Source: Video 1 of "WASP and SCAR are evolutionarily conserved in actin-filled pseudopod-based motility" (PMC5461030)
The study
The authors ask how two activators of the Arp2/3 complex, WASP and SCAR/WAVE, relate to crawling with actin-filled pseudopods, comparing genomes across eukaryotes and testing human neutrophil-like cells and a chytrid fungus.

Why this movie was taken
It follows both activators in the same live cells. HL-60 cells, differentiated into neutrophil-like cells with DMSO, express TagRFP-T-WASP (red) and Hem1-YFP (green), a core component of the SCAR regulatory complex; native Hem1 is targeted by shRNA in this line. Cells are on fibronectin-coated glass, imaged by TIRF, which lights only about 100 nm at the ventral surface. There are five side-by-side examples, each with three stacked views: apparently SCAR complex (top, grey), WASP (middle, grey) and the colour overlay (bottom). The second example is black by the last frame. White lines on the left overlay are annotations, probably for line scans or kymographs. Clock 0 to 198 s, about 2 s per frame. Scale bar 10 µm.

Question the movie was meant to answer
Where are WASP and the SCAR complex at the ventral surface, and how do their distributions change over time relative to each other?

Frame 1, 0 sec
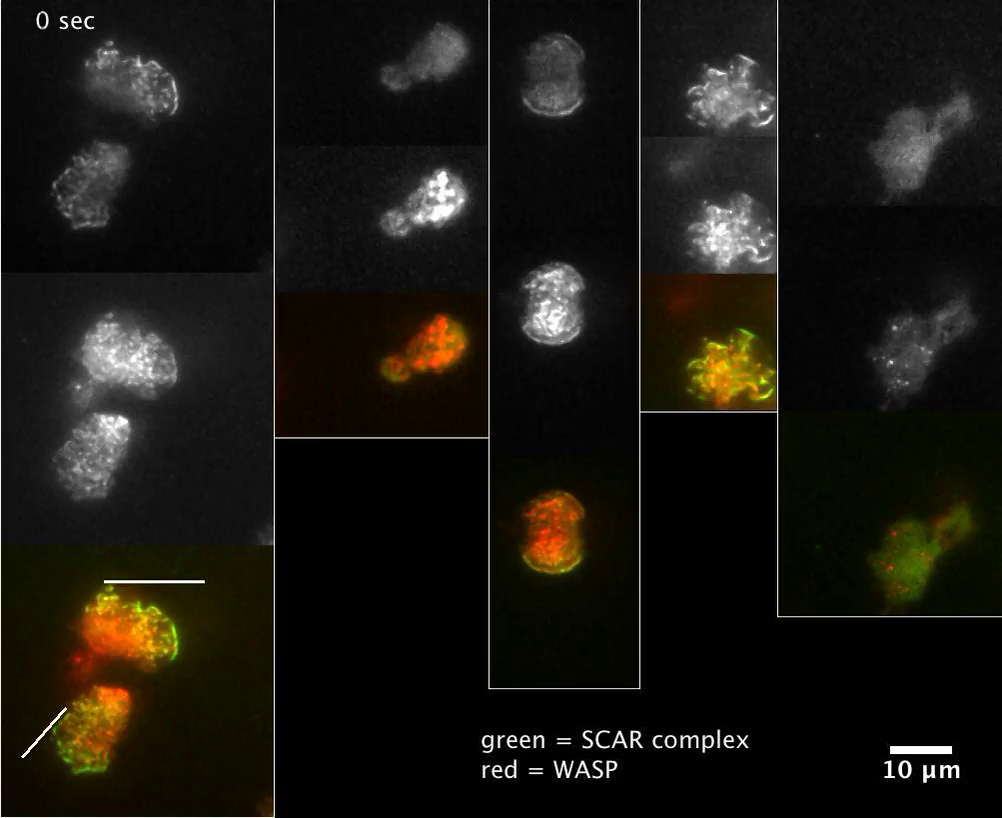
These neutrophil-like cells crawl by pushing out pseudopods, in which the Arp2/3 complex nucleates branched actin that drives the membrane forward. Arp2/3 needs activators: WASP, classically switched on by Cdc42 and phosphoinositides, and SCAR/WAVE, which works in a Rac-responsive complex containing Hem1. In other HL-60 work, Hem1 forms propagating fronts that match zones of protrusion, with actin assembly thought to inhibit further binding (PMC4900667). WASP in these cells is reported at the leading edge and in ventral puncta that stay fixed to the substrate and, toward the front, do not coincide with clathrin (PMC8719638), so its part in protrusion is the open question. Because TIRF reports only the membrane near the glass, the movie can test whether the two activators share sites and timing there.

The cells begin in different states. In the first example, both cells are already polarized, with Hem1 in arcs and short curved streaks along one margin while WASP spreads over more of the ventral surface in a mottled pattern. The third cell carries Hem1 arcs at two opposite ends, probably competing fronts, with WASP faint in those arcs and strong in patches between them. In the fourth, both activators share branching, curved bands, with SCAR relatively enriched at the outer tips. The second and fifth cells lack clear SCAR arcs; WASP forms coarse patches in one and sparse puncta in the other. Direction of travel cannot yet be judged.

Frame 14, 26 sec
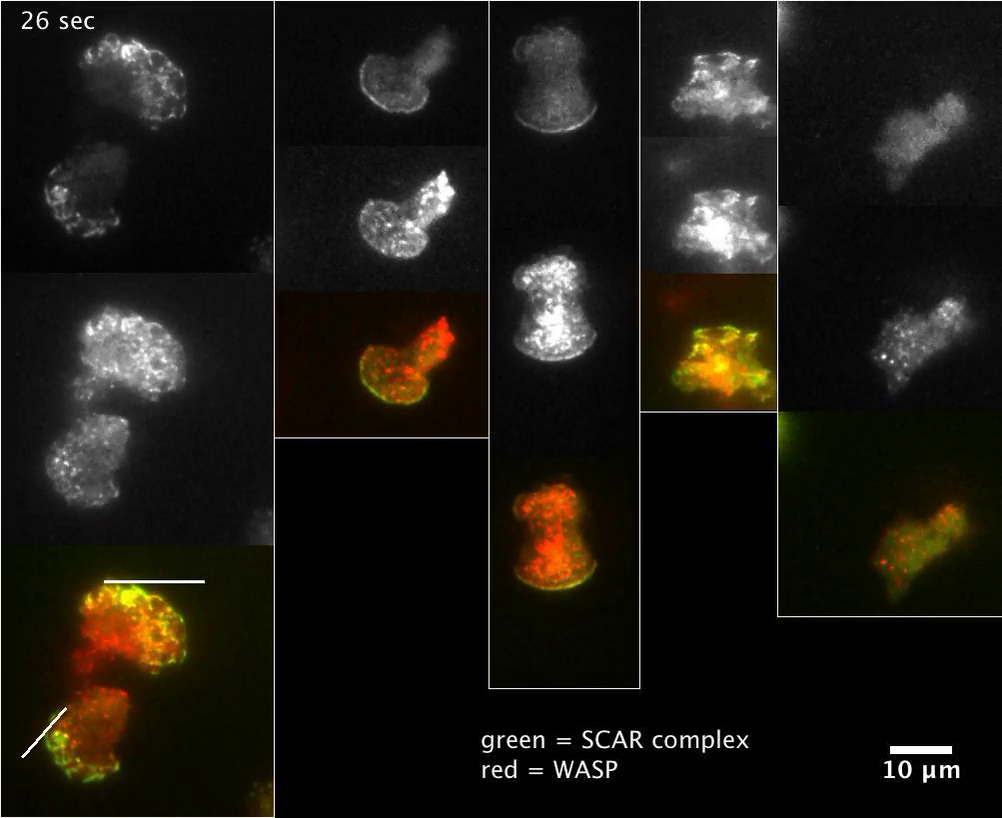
The second cell is building a new pseudopod: its small lobe widens into a rounded front that advances about 4 µm in 26 s, and Hem1, with no clear arc there before, now lines the advancing rim. WASP shares this rim but also forms puncta across the new ventral membrane, and stays strong in the narrowing body behind. The likely logic is that the SCAR complex concentrates where Arp2/3-built actin meets the leading membrane, while WASP also works at other sites, perhaps where the membrane engages the substrate.

The third cell is still pushing out both ends. One advances roughly 3 µm behind a broad, bright Hem1 arc; the opposite end also extends, by about 1.5-2 µm, although its Hem1 arc is dimmer and breaks into curved fragments. Both ends widen while the waist between them hardly changes, so the competition is tilting but not yet decided. In the first example, the lower cell loses Hem1 from its interior and keeps it at the advancing margin, where WASP puncta accompany it. The fourth cell's bands reorganize within seconds. The fifth gains WASP puncta without a Hem1 arc, so WASP can accumulate without strong local SCAR enrichment.

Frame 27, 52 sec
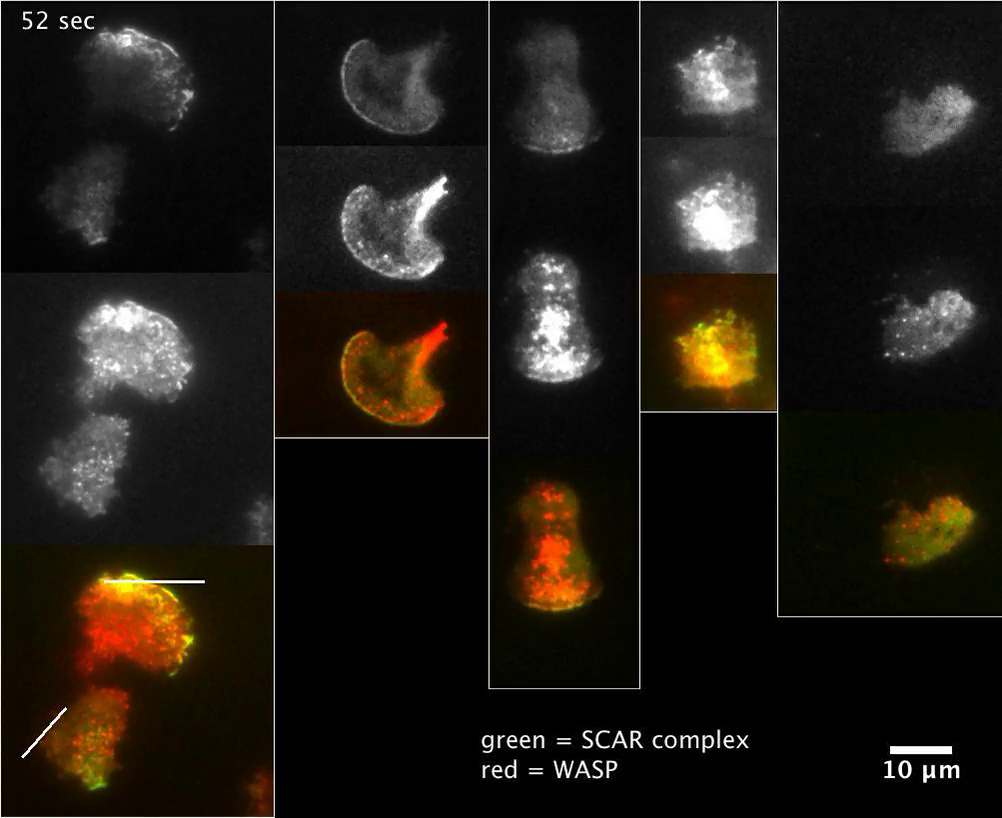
The second and third cells are now committed to one front each. The second cell's pseudopod spreads steadily into a crescent, its rim advancing about 3 µm with Hem1 and WASP along nearly all of it. Its WASP-rich tail narrows but hardly shifts, so the front is stretching away from a rear still attached. The third cell's front also advances roughly 3-4 µm while the losing end gives up its Hem1 arc and narrows, leaving separate WASP patches. By 52 s the winning Hem1 arc has itself become fainter and patchier, so its output may be fluctuating.

The lower cell of the first example separates the two activators best: Hem1 fades from its side margin over about 20 s and reappears as a small focus at one corner, while WASP puncta persist. Local SCAR recruitment is evidently transient and need not take WASP with it. The fourth cell draws in its branched bands and compacts its contact area. The fifth pulls in its narrow projection, leaving WASP puncta near that margin, possibly at substrate-linked sites.

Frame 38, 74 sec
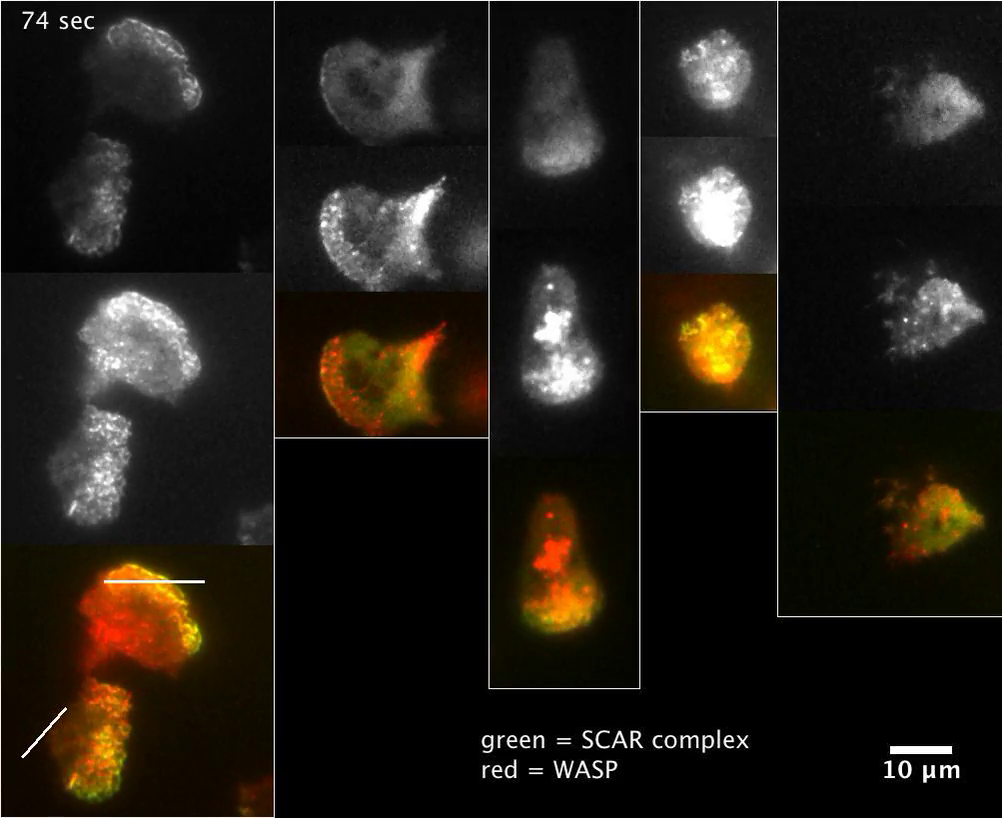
The second cell speeds up as its SCAR rim fades. Its front ran at about 7 µm/min while Hem1 formed a sharp continuous rim, and from about 60 s it runs at about 10 µm/min while that rim weakens steadily; WASP puncta now stand out along and behind it, and the lower flank pulls in to a ragged margin. A bright rim therefore does not set the pace here, though diffuse SCAR may still act. The third cell advances about another 4 µm as its thin Hem1 arc gives way to a broader, diffuse front zone rich in both proteins. Its central WASP patch barely moves relative to the glass as the tail tapers and loses most of its puncta, which suggests a substrate-linked structure, though WASP turnover there is unknown.

The lower cell of the first example repolarizes: the Hem1 corner focus expands into curved streaks around that end and along one side. WASP concentrates there too, as the opposite side dims in both, so the separation seen earlier was temporary. The fourth cell rounds up further. The fifth tapers to a point at one end without a Hem1 arc, while at the other it gains small separate spots of WASP, and more weakly Hem1, on glass that its contact area had not covered before. They are probably first touchdowns of a new protrusion lying just above the TIRF field.

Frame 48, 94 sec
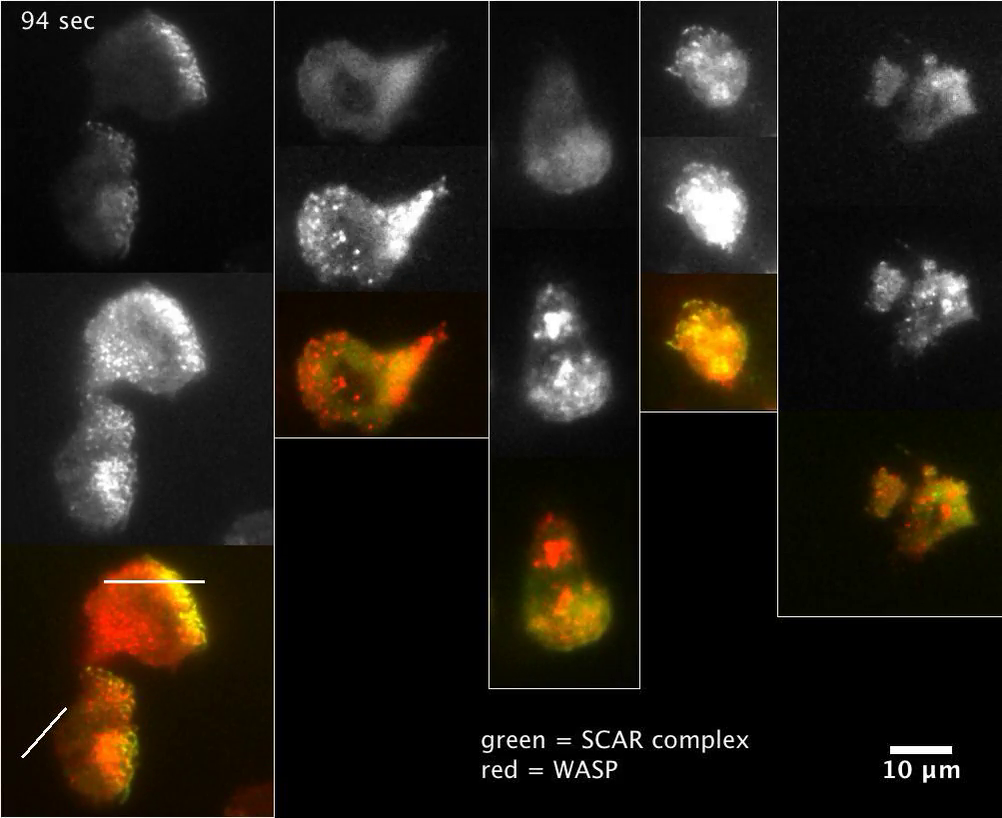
Crawling continues without a sharp Hem1 rim in the second and third cells, which advance about 3.5 and 2.5 µm with the SCAR complex diffuse. The second cell keeps its faster pace of about 10 µm/min even though its front rim no longer stands out in Hem1. Weak SCAR activity could still drive this, so WASP is not shown to suffice. In the second cell, WASP puncta brighten and come to lie behind the front as its membrane moves past them, while the ragged flank pulls in to leave one tapered, WASP-rich tail. The third cell's tail end draws in by about 3 µm toward the central WASP patch, which stays nearly fixed to the glass but shrinks, supporting substrate linkage with gradual disassembly.

Both cells of the first example refocus Hem1 onto one side. In the lower cell, WASP gathers just behind that margin while the end it recently favoured loses Hem1.

The fourth cell re-extends fine curved projections carrying both activators. The fifth cell's small spots grow and merge into a separate contact patch with WASP and Hem1, probably joined to the body above the TIRF field, so the cell is placing a second foothold rather than leaving material behind.

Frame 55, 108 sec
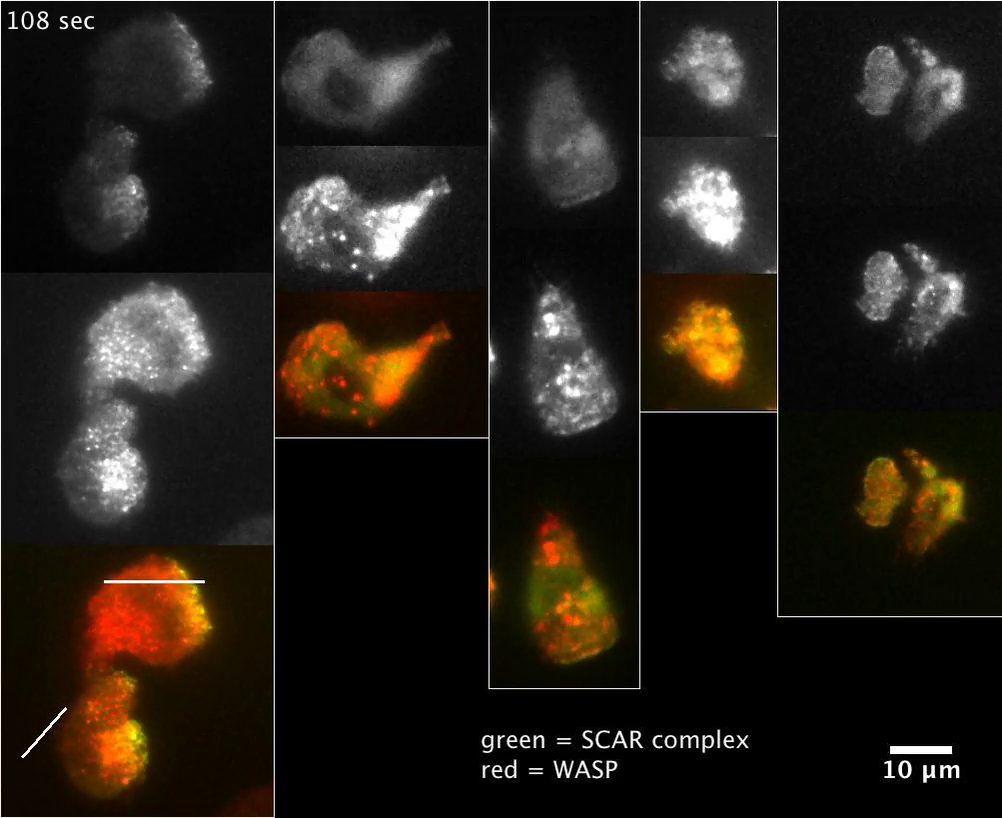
SCAR recruitment is renewed at the third cell's front: as the cell advances another 2-3 µm and its front broadens to one side, a thin Hem1 line reappears along the rim, with WASP beside it. The diffuse phase was thus a lull. The rear WASP patch shrinks further while staying put, as expected for a disassembling substrate-linked structure.

The second cell advances about 2.5 µm still without a sharp Hem1 rim. Its WASP puncta hold their places on the glass as the front moves ahead and the lower flank draws in. WASP intensifies in the narrowing rear, perhaps partly because the membrane there is more closely apposed.

The first example's lower cell bulges nearly 2 µm where Hem1 is strongest; its upper end keeps only small, weaker Hem1 foci among its WASP puncta and moves about 1 µm or less, an association between SCAR and local protrusion.

The fifth cell's new contact expands into a smooth oval carrying both activators while the older contact shrinks and breaks up, so adhesion is probably shifting toward it.

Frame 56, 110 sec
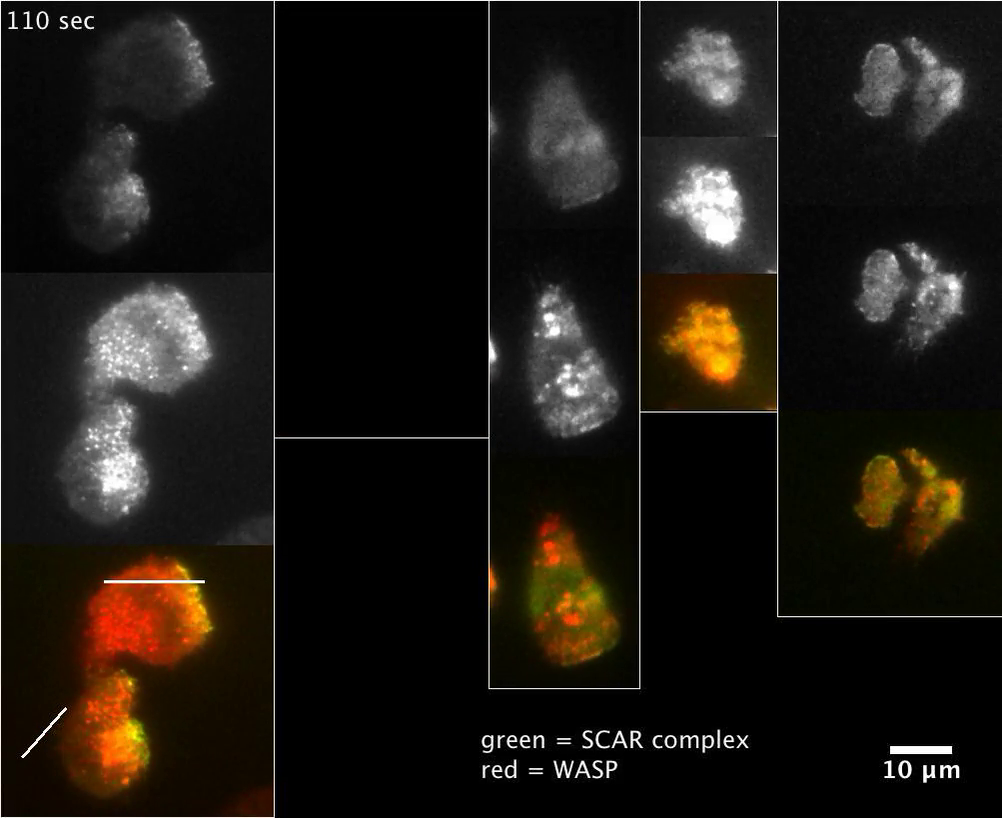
The remaining four examples keep essentially the same organization over these 2 s, so SCAR and WASP patterns at the ventral surface persist for at least this long even though they remodel over tens of seconds. In the third cell, the renewed thin Hem1 line still follows the leading rim with WASP beside it, while the rear WASP patches hold their places. Both cells of the first example keep Hem1 along one side, and WASP puncta extend well beyond it. Small brightness shifts in the fourth and fifth cells are too brief to call recruitment or loss.

The second cell's recording has ended: its signal and background vanish together in all three views, which detachment or bleaching would not do. It was last seen advancing with diffuse Hem1, substrate-fixed WASP puncta and a WASP-rich tail, so whether its SCAR rim would have returned, as in the third cell, or its tail released remains unknown.

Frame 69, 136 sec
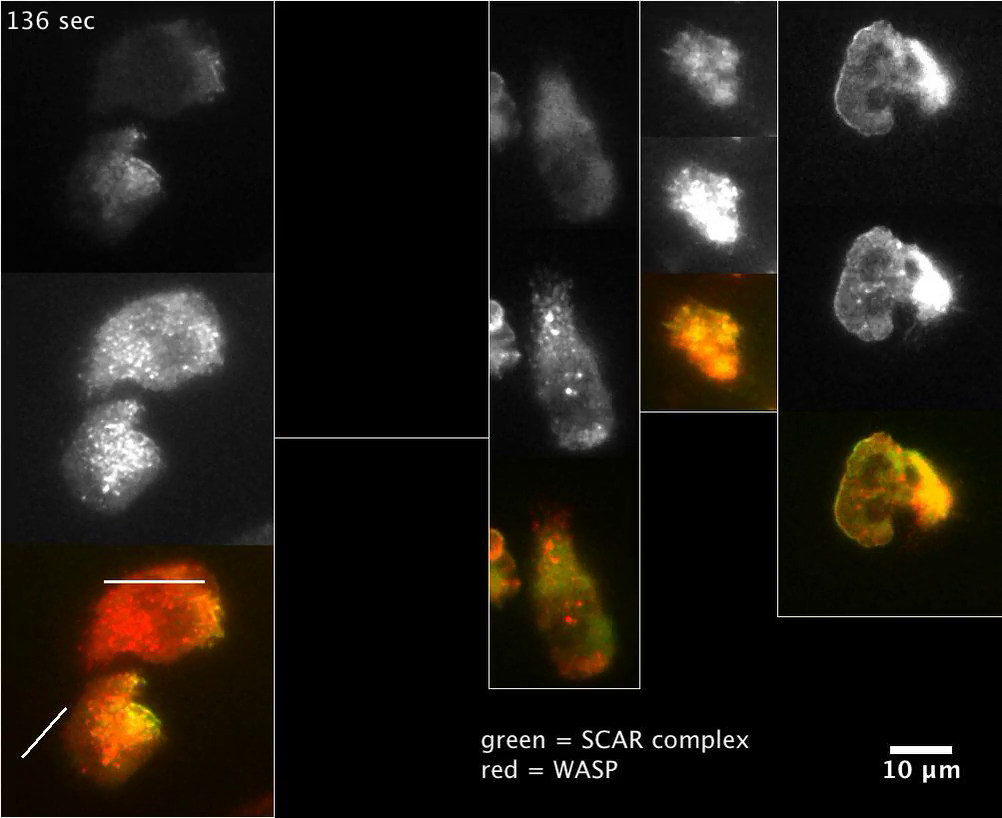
The fifth cell's separate contacts turn out to belong to one cell, as suspected. The newer contact spreads from about 12 to 18 µm long and, between 118 and 124 s, joins the older one around a gap where the membrane probably stays above the TIRF field. Hem1 sharpens along the expanding outer rim with WASP beside it, while WASP puncta mark the interior. The older contact brightens strongly in both proteins and bears fine fibres. Such a parallel rise probably reflects closer membrane apposition as well as any recruitment.

In the first example, the upper cell advances about 2 µm and the lower cell's bulge about 3 µm where Hem1 persists, the bulge becoming a wedge edged by a Hem1 arc with WASP puncta filling the area behind it. Hem1 also flares in the lower cell's upper end at about 114-122 s, yet that end moves only about 1 µm, so local SCAR recruitment is not always followed by strong protrusion.

The third cell's renewed Hem1 line proves brief: it fades as the front narrows, yet the tip gains roughly 2 µm, slowing, with WASP relatively enriched. The rear WASP patch is reduced to a few nearly fixed foci, but many small WASP puncta appear around them, so this end is assembling WASP sites as well as losing them.

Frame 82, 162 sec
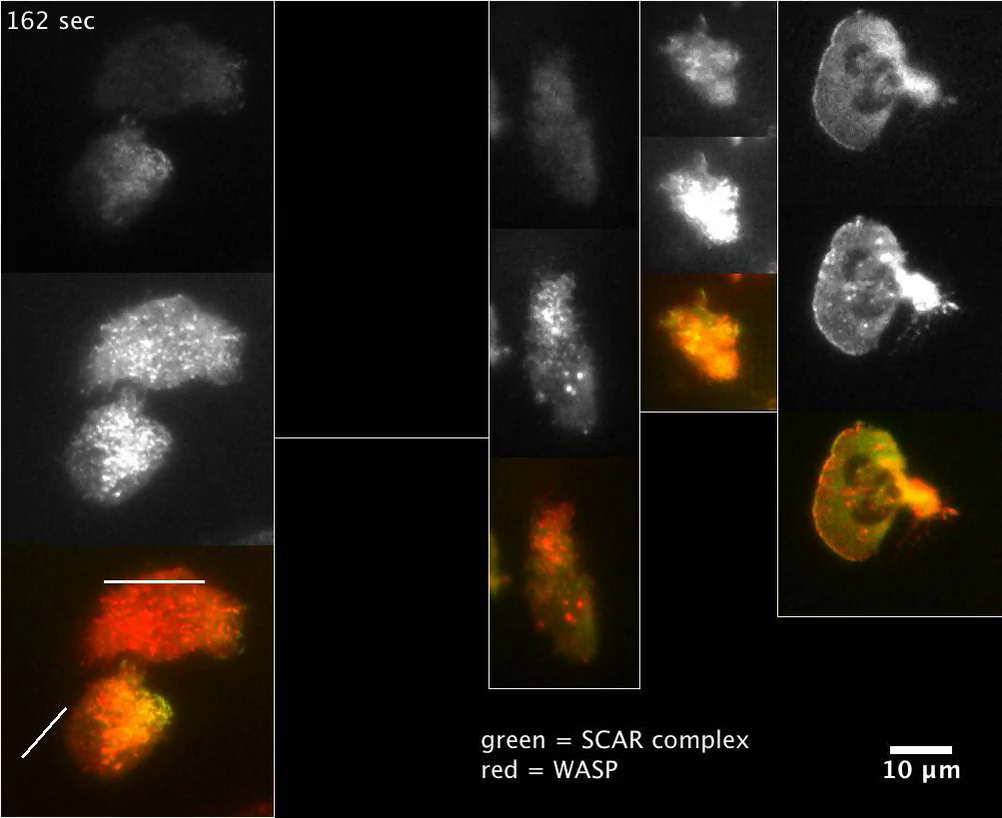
The third cell reverses. Its front stops at about 136 s and then withdraws about 3 µm, losing its WASP band while Hem1 there stays diffuse; from about 148 s the former rear instead extends about 2 µm. WASP shifts the same way, with puncta becoming denser in the former rear and sparser toward the old front. The bright WASP puncta between the two ends hold their places on the glass, so the whole cell is not simply sliding. In other HL-60 work WASP puncta form mainly under the leading half and WASP can return to substrate sites when a cell repolarizes (PMC8719638), which fits a new front here. It forms without a sharp Hem1 rim; what triggers the switch is not reported.

The fifth cell now has a clear front and rear. Its newer contact advances about 3.5 µm and lengthens to roughly 22 µm, filling its side notch, while the older contact shrinks into a tapered tail. Hem1 falls faster than WASP in that tail, and WASP marks beads and strands left on the glass, probably retraction fibres. The front's Hem1 rim thins as WASP foci grow prominent along the still-advancing edge.

In the first example, the upper cell advances 2.5-3 µm as its Hem1 band breaks into small marginal foci, with WASP puncta populating the new ventral membrane. The lower cell's wedge extends 2-3 µm and broadens into a rounded front with short Hem1 streaks. The fourth cell extends a thin projection carrying both activators.

